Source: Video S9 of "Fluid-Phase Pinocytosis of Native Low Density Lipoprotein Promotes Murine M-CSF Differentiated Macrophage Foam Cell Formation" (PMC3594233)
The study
The authors grow macrophages from mouse bone marrow for about a week in M-CSF, give them native LDL, and use inhibitors and mutant mice to test which cell components act in LDL uptake, cholesterol accumulation and macropinocytosis (uptake of fluid in large vacuoles, macropinosomes).

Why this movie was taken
It is the drug vehicle (DMSO) control for a set of movies with inhibitors of GTPases, tubulin and the vacuolar H(+)-ATPase. The macrophages (wild-type, according to the matching figure) were pretreated 30 min with vehicle, without serum or M-CSF, then given fresh serum-free medium with 50 ng/ml M-CSF and vehicle, and filmed during this 30 min treatment. Single panel, phase contrast, 20X objective, 37°C; no fluorescent marker, so grey levels are optical contrast only. One image every 10 s for 30 min (180 images; the file repeats some frames). No clock or scale bar in the frames.

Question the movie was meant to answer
In medium with M-CSF and no inhibitor, do the macrophages show macropinocytosis, and how do the cells and any vacuoles in them change over time?

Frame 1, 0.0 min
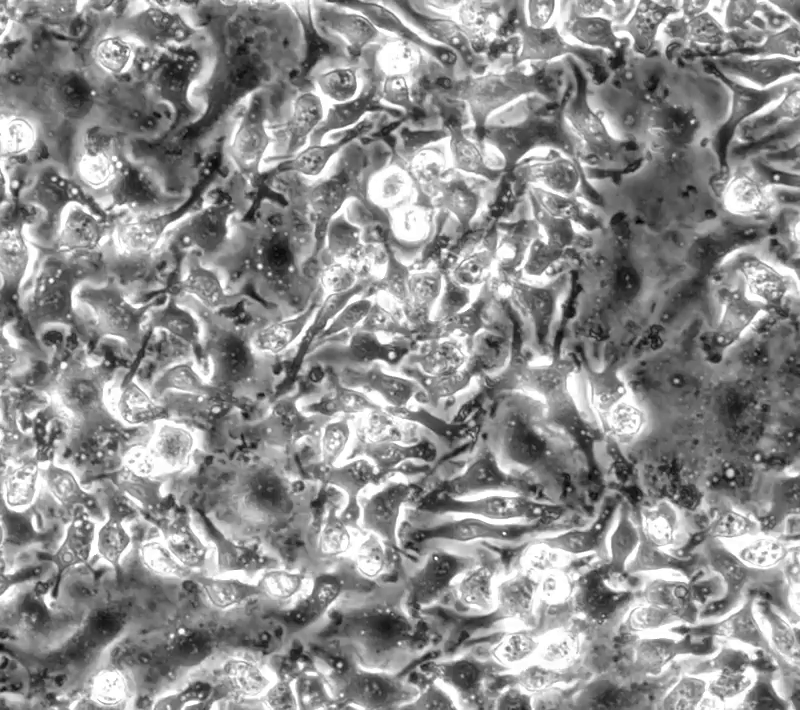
These are mouse bone-marrow macrophages, differentiated and kept alive by M-CSF signalling through its receptor, the tyrosine kinase CSF1R. In macrophages generally, this receptor works through PI3-kinase and Rac-family GTPases to drive actin ruffles at the cell margin. Some ruffles fold back and seal, trapping medium in a macropinosome. These vacuoles then typically move inward, acidify through the V-ATPase, shrink, and fuse with one another or with lysosomes. Fluid taken up this way carries dissolved LDL without needing a receptor for it, which is why the pathway matters here. With vehicle alone, this film sets the baseline against which the GTPase, tubulin and V-ATPase inhibitors will be judged.

At the start, after 30 min without M-CSF and with the factor just restored, the macrophages form a crowded, mixed population. Some are spread so thin that they look flat and dark, others are spindle-shaped with long processes, and a minority are rounded and strongly refractile, so loosely attached, possibly dividing or dying. Many cells already hold small round inclusions, pale or dark, often clustered near the nucleus. One still image cannot separate macropinosomes from lysosomes or lipid droplets; formation at a ruffling edge, inward movement and change in size would identify them.

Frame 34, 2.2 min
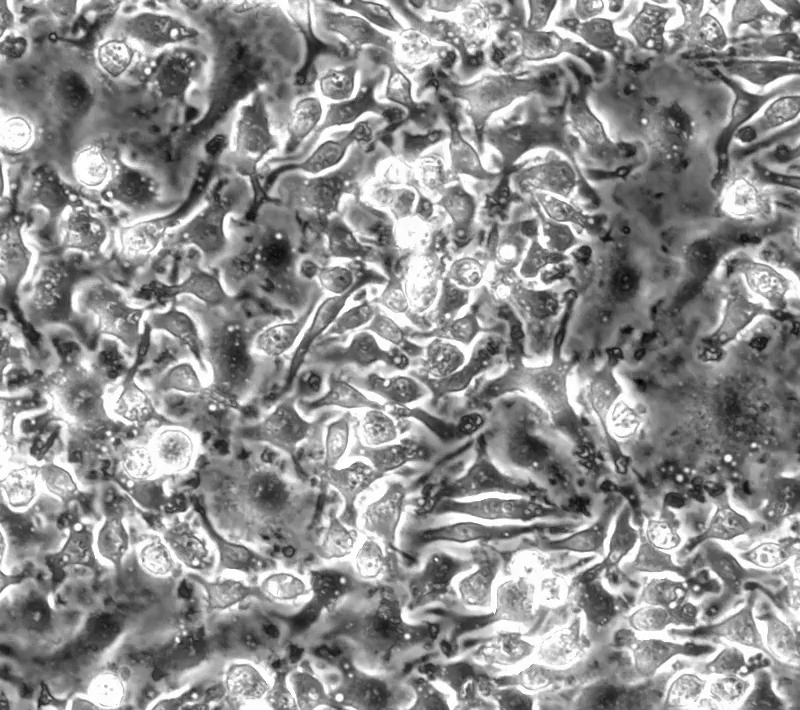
The macrophages are already ruffling: along many margins, small dark, curled folds appear, change shape and vanish within tens of seconds, while most cell bodies stay in place. This speed fits actin-driven ruffles, probably sustained by the restored M-CSF, although without a film of cells lacking the factor that link is inferred.

One thinly spread macrophage already shows vacuole traffic. Several small pale vesicles lie around its nucleus; at its upper edge a few of them crowd together by 0.9 min, are replaced within about 10 s by one bright, slightly elongated vesicle, and this rounds up and persists. Fusion of small endocytic vacuoles explains this sequence best, although the joining of the membranes is too fast for these frames. No vacuole can yet be traced from a ruffle inward.

In the rounded cluster, two compact cells become irregular and less uniformly refractile, while a granular neighbour below becomes more compact and refractile. Attachment and cell height are thus changing within minutes, with no clear division or lysis.

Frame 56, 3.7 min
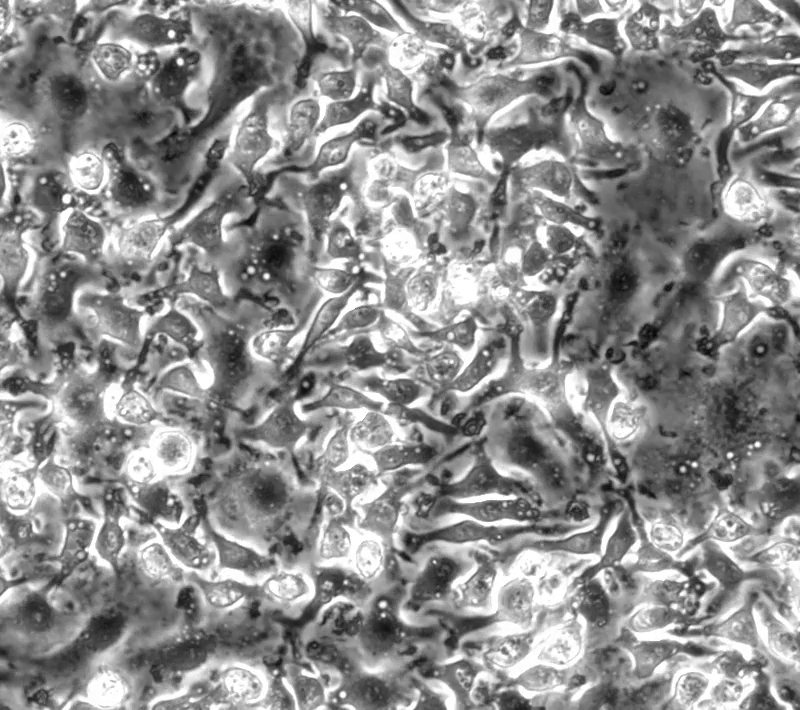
The thinly spread macrophage now makes new vacuoles. Beside the dark folds on its left side, pale patches appear by about 3.0 min; by 3.2 min one is a dark-rimmed ring and a second is an elongated pair nearer the nucleus, and by 3.4–3.6 min both are bright, round spheres much larger than the old perinuclear vesicles. Appearing next to ruffles, gaining a rim and then staying round is what closing macropinocytic cups should look like, although the final sealing is below the resolution of phase contrast. The single vesicle formed earlier at the upper nuclear edge is still present but smaller, as if it is losing fluid.

Ruffling continues elsewhere: dark curled folds rise near the upper edge of the large flat cell on the right, and a denser patch builds at its lower boundary within about half a minute, probably from local bursts of Rac-driven actin assembly.

In the rounded cluster, the refractility shifts sideways and leaves a duller, granular cell behind. The compaction I described earlier was probably a loose cell sliding over its neighbours.

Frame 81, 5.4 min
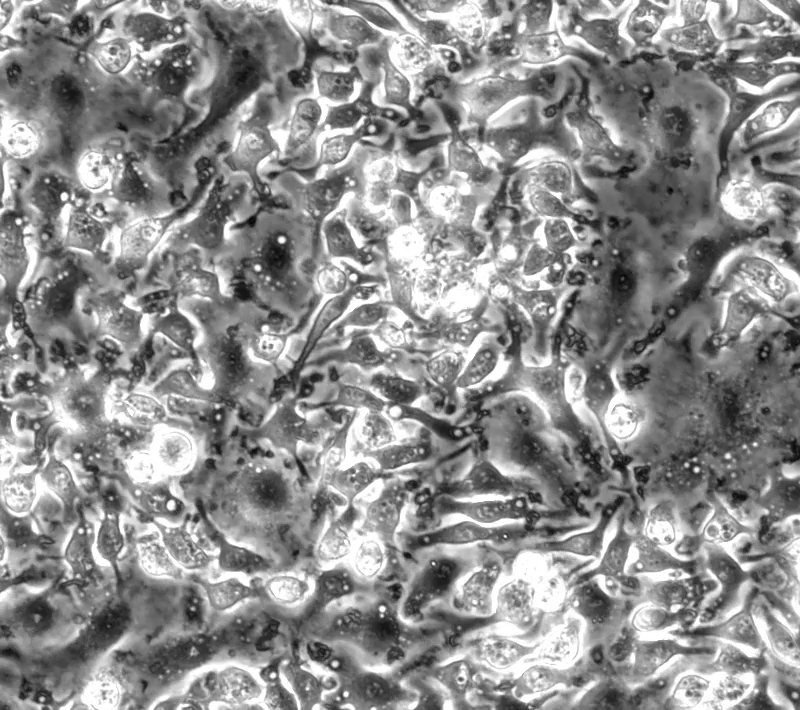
The macrophages give clear signs of macropinocytosis: new phase-bright vacuoles that appear and stay. In the dark process running toward the ruffling tip near the centre, a faint round outline appears within about 20 s, takes on a rim, becomes a bright sphere by 4.6 min and then holds its place. Another appears at about 4.2 min in a cell left of centre and also persists. Ruffles do not last like this, so sealed, fluid-filled compartments are likely.

In the thinly spread macrophage, vacuoles merge. The larger sphere at lower left takes in a small touching neighbour at about 4.0 min and looks bigger afterwards. At the upper nuclear edge, new vesicles arrive beside a dark fold from about 4.2 min; two that touch at 4.9 min form one oval body by 5.1 min, which then rounds into the prominent vesicle seen at 5.4 min. Fusion of macropinosomes with one another or with endosomes would do this.

Margins keep ruffling, with a jagged fold briefly rising along the large flat cell's left border. Rounded cells in the central cluster continue to shift over one another, and a lens-shaped neighbour becomes rounder, suggesting local contraction or loosened adhesion.

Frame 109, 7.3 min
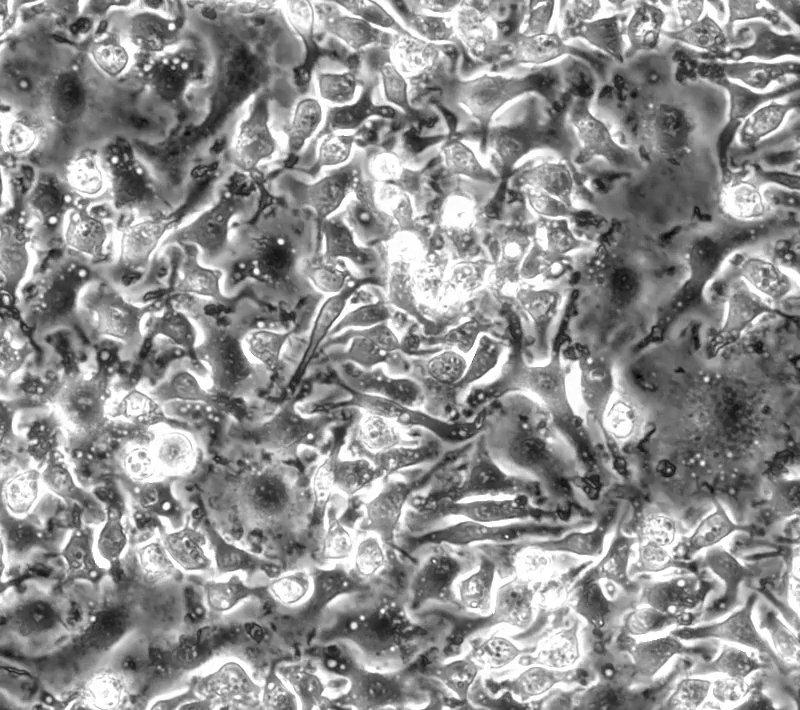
The macrophages keep macropinocytosing, and their new vacuoles mature in place. The sphere in the dark process near the centre persists: after 6.1 min it looks greyer and smaller as its thickened cell body shifts along the process, but the same round compartment can be followed through 7.3 min, so it has lasted about three minutes. The prominent vesicle at the upper nuclear edge of the thinly spread cell also stays, shrinking steadily in diameter by about a sixth between 5.4 and 7.1 min while focus is stable. Loss of fluid fits this: in macrophages generally, macropinosomes shrink osmotically as ions and water leave (PMC9203271).

The central process's tip ruffles densely around 6.7–6.9 min, then quietens. Elsewhere, pale vesicles become larger in the dark upper-left cell, consistent with ongoing uptake and inward traffic, though their origins are not traced.

Adhesion also remains dynamic: one granular cell in the cluster compacts into a refractile sphere, while a small rounded cell beside the spindle-shaped one flattens, probably by spreading.

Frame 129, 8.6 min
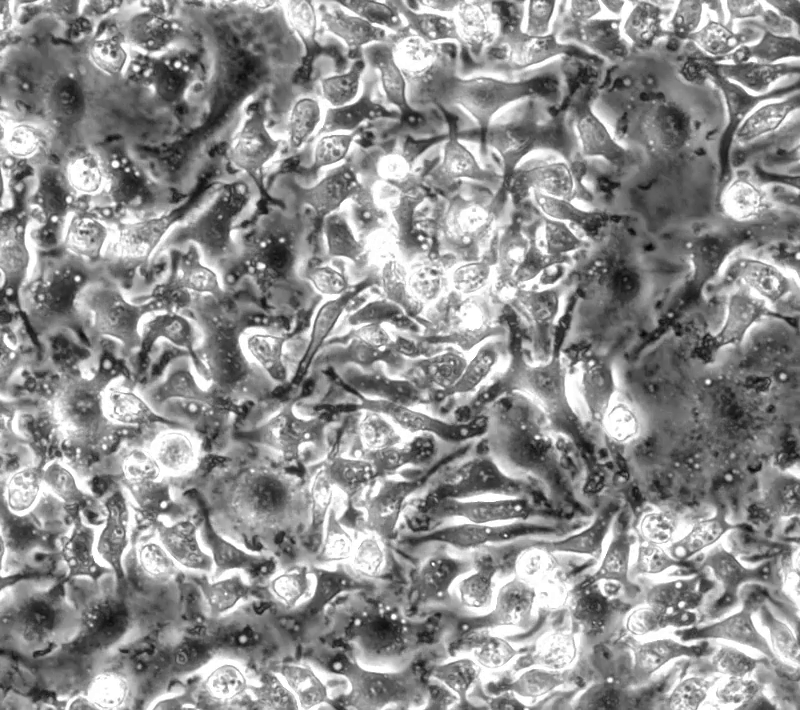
The thinly spread macrophage adds and fuses vacuoles while older ones shrink. Its prominent vesicle at the upper nuclear edge remains but becomes smaller. A new bright sphere appears beside it at about 7.7 min, under a patch of dark folds, and stays. At the lower left of the nucleus, several vesicles crowd together and by 8.0–8.2 min form a curled, irregular pale mass, which by about 8.5 min has rounded into one lobed, larger vacuole. Fusion of several compartments explains this better than drift or focus, because their neighbours keep their size.

The flat lower-central cell keeps its field of fine perinuclear vesicles without clear gain or loss; a brief defocus near 8.0 min makes them fade and return. Small round outlines also lie along the dark process near its formerly ruffling tip. They may be young macropinosomes, but their closure is unresolved.

In the rounded cluster, one intensely refractile cell dulls and reveals granular contents, probably by flattening. Below it, the bright mass shrinks toward a compact sphere as a vesicle-filled neighbour becomes visible, consistent with overlapping cells separating.

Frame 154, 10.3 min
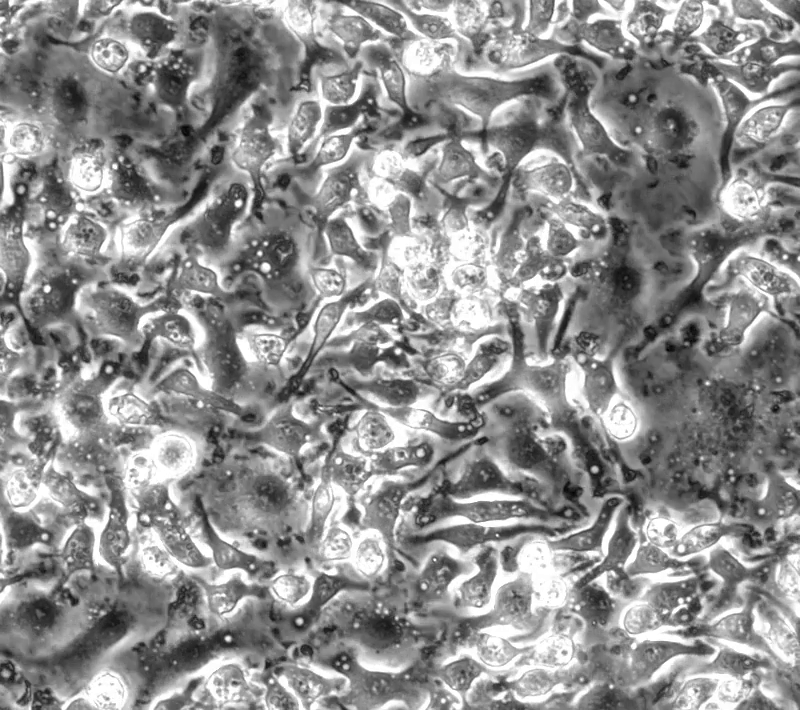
The macrophages keep ruffling, and two flat cells show vacuoles growing or appearing. In the thinly spread macrophage, the vacuole assembled at the lower left of the nucleus enlarges stepwise from about 8.8 to 9.6 min, turning oval and then round while small neighbours beside it disappear. It ends as the largest bright sphere in the cell, so fusion is the likely way it grows. The older vesicle at the upper nuclear edge meanwhile shrinks almost out of sight.

On the large flat cell at upper right, one pale vacuole lies among dark folds until about 9.0 min and is a clear dark-rimmed sphere by 9.3 min, once the folds thin out; a second appears nearer the nucleus by 9.3–9.6 min. Both persist to 10.3 min. That fits ruffles closing into macropinosomes, though the sealing is not resolved. The central dark process ruffles strongly again at its tip from 9.8 min, so its activity comes in bursts.

The rounded cells now draw together: two refractile ones slide inward, forming a tighter cluster. This revises my suggestion that overlapping cells were separating.

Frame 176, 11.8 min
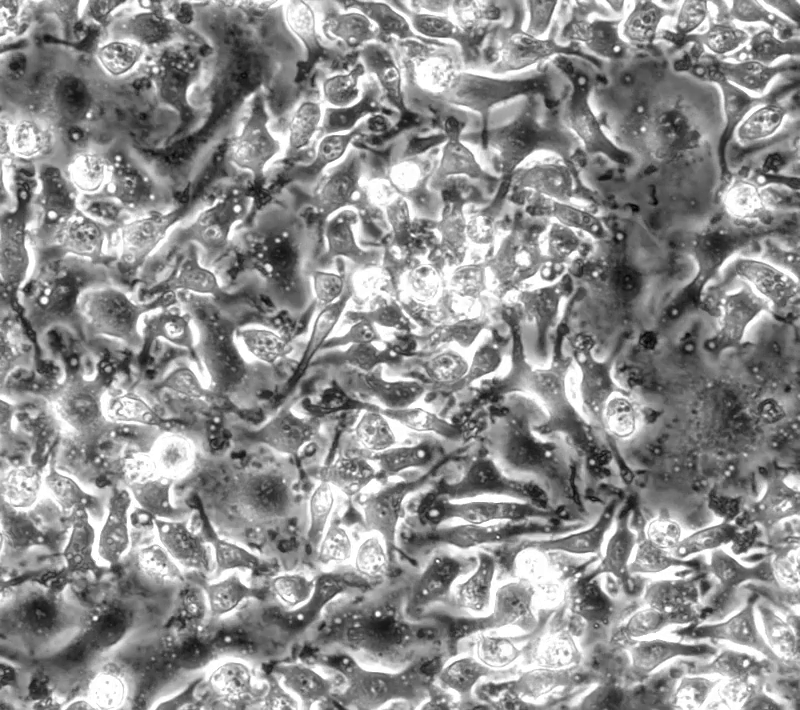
The macrophages keep ruffling in short bursts, now mostly on the upper surfaces of the flat cells, while their vacuoles shrink slowly. In the thinly spread macrophage, the large vacuole at the lower left of the nucleus stays throughout, its diameter falling by roughly a fifth between 10.1 and 11.7 min with focus unchanged, as expected if fluid leaves a sealed compartment. Smaller vesicles gather around it. On the large flat cell at upper right, the two pale vacuoles left of the nucleus also persist and become smaller and brighter, as dark folds gather over the nucleus from about 11.3 min.

A neighbour's thin, lumpy process, with ring-like vacuoles at its base, crosses the upper-left border of the large cell below. Between about 11.3 and 11.8 min its outer part draws together into a compact, dark tangle. This is a contracted, ruffling process tip rather than a closed macropinosome.

The rounded cluster loosens, so its tightening was brief: one refractile cell slides off its granular neighbour within about 30 s. Another rounded cell, beside the right-hand flat cell, dulls and reveals vacuole-like contents, probably as it flattens.

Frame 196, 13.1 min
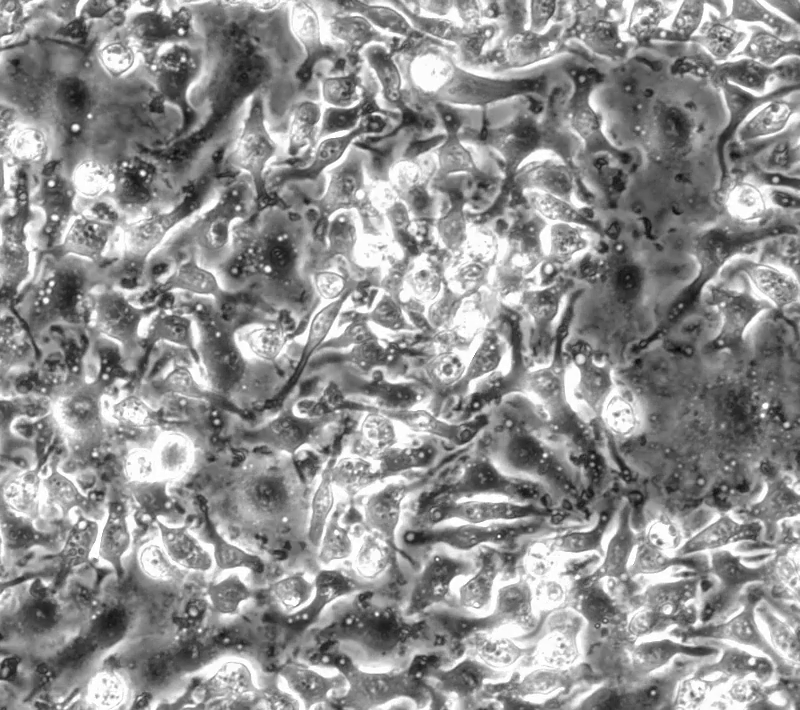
The macrophages continue to ruffle, and one extends its process again across its neighbours. Along the boundary between the two large right-hand flat cells, the tangle left by the contracted tip opens into rings and folds from about 12.0 min and lengthens into a dark, lumpy process by 12.5–12.8 min. The ring-like spaces within it may be vacuoles or gaps between folds, and small bright vesicles lie along its base. Dark folds also gather along the left border of the upper flat cell, probably another local burst of actin assembly.

The thinly spread macrophage keeps its large vacuole at the lower left of the nucleus, still shrinking slowly, together with several smaller vesicles. In a rounded cell below the central cluster, several inclusions grow distinct by 12.5–12.7 min and remain. They could be growing vacuoles, but the cell flattening or shifting in focus would also reveal them.

Adhesion changes in both directions: a refractile cell glides up the cluster's left side, while the pair above it dulls. No division is visible.

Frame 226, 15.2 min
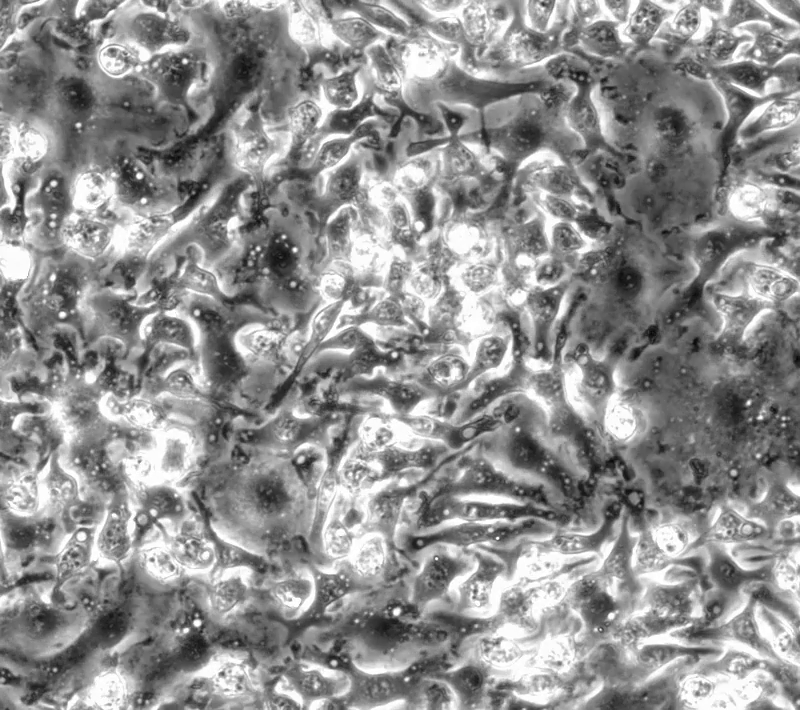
The thinly spread macrophage now shows macropinosome formation away from its nucleus. Near its lower margin, a small dark fold at 14.0–14.3 min becomes a dark-rimmed ring with a pale centre by about 14.5 min. The ring stays round, starts to shift toward the nucleus and brightens by 15.2 min. In macrophages generally, M-CSF-induced ruffles close into cups and the resulting vacuoles move toward the cell centre (PMC4310286); this sequence matches, although the moment of sealing is not resolved. On the nucleus's right edge, several tiny vesicles give way to one bright sphere by 14.7 min, probably by fusion, while the older vacuole at lower left goes on shrinking.

In the crowded cells at lower left, thick, finger-like dark folds rise near 14.2–14.5 min and then break up. Where the spindle processes converge beside the lower right-hand flat cell, a dark-rimmed ring with a pale centre has been stable since about 13.5–14.0 min. That is long for a ruffle; a vacuole or a gap enclosed by touching processes would fit.

Above the cluster, a cell spreads thin, dark arms from about 14.2 min, while a cluster cell compacts into a bright sphere by 14.5 min.

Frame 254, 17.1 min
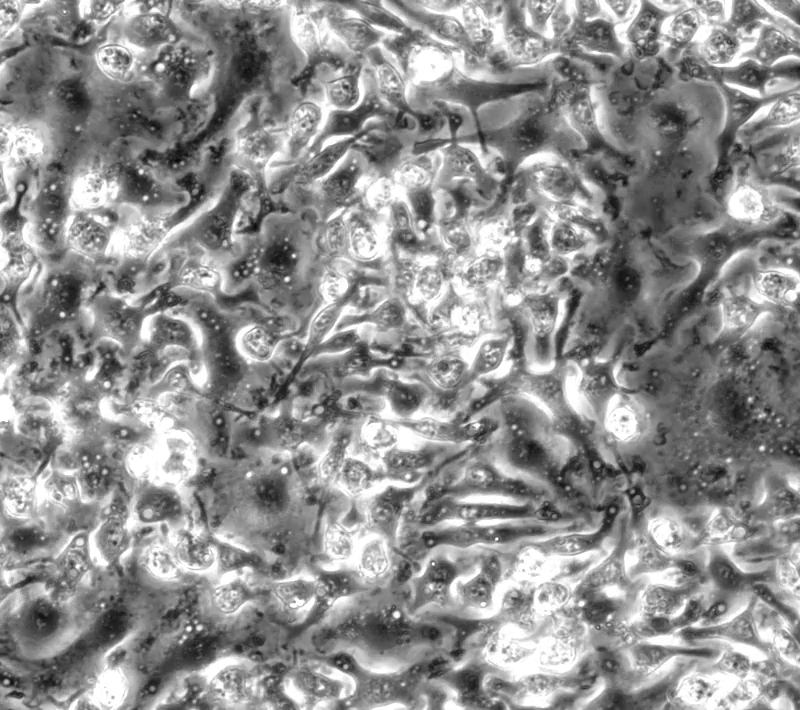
The new vacuole of the thinly spread macrophage reaches the nucleus. It travels inward by about three of its own diameters from where it formed, touches a small vesicle at about 15.5 min, forms one oval body with it by 15.7 min and rounds up at the lower nuclear edge, where it stays bright to 17.1 min. This is the inward movement and fusion expected of a macropinosome. The older vesicles left of the nucleus become smaller and dimmer, by loss of fluid and perhaps through the slow softening of focus that has now begun.

A spindle-shaped cell below the rounded cluster carries a pale, dark-rimmed body at its tip, with active folds beside it. The body remains clear to about 16.7 min, then narrows and is largely hidden by a dark tangle of folds by 17.1 min. A vacuole overlain by ruffles would fit, as would an enclosed space that is emptying; no release is seen.

A cell near the upper-left corner shows a dense group of pale vesicles. Dark curls also gather at the top of the upper right-hand flat cell. In the cluster, two intensely refractile cells dull from about 16.4 min and reveal granular contents, probably by flattening, while a cell to its lower left rounds up.

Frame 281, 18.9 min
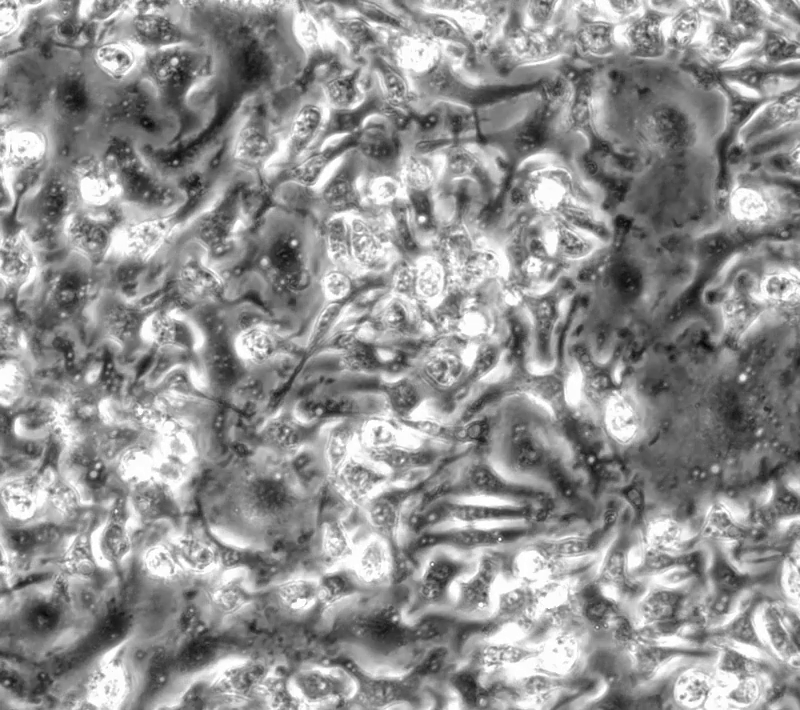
The thinly spread macrophage delivers another vacuole to its nucleus. A dark-rimmed ring with a pale centre lies toward its upper margin at about 18.0 min, moves inward and becomes a bright sphere at the nuclear edge by 18.7 min. Below the nucleus, a group of small vesicles gathers among dark folds.

Vacuoles fade from view in several other flat cells, including the perinuclear vesicles of the flat lower-central cell and the group near the upper-left corner. Focus softens markedly over the same minute, so this fading is not good evidence of vacuole loss, and the smooth, curved border that sharpens below the lower-central cell may be partly optical too. The lower right-hand flat cell nevertheless shows bright vesicles by 18.9 min.

Beside the lower right-hand flat cell, the pale-centred ring where thin processes converge persists, changing from round to angular and back. Its angular shape at about 18 min suits a space held open between taut processes as well as a vacuole.

One refractile cell glides about two cell diameters out of the cluster, another compacts into a sphere, and two granular neighbours flatten side by side; both were already visible, so this is not division.

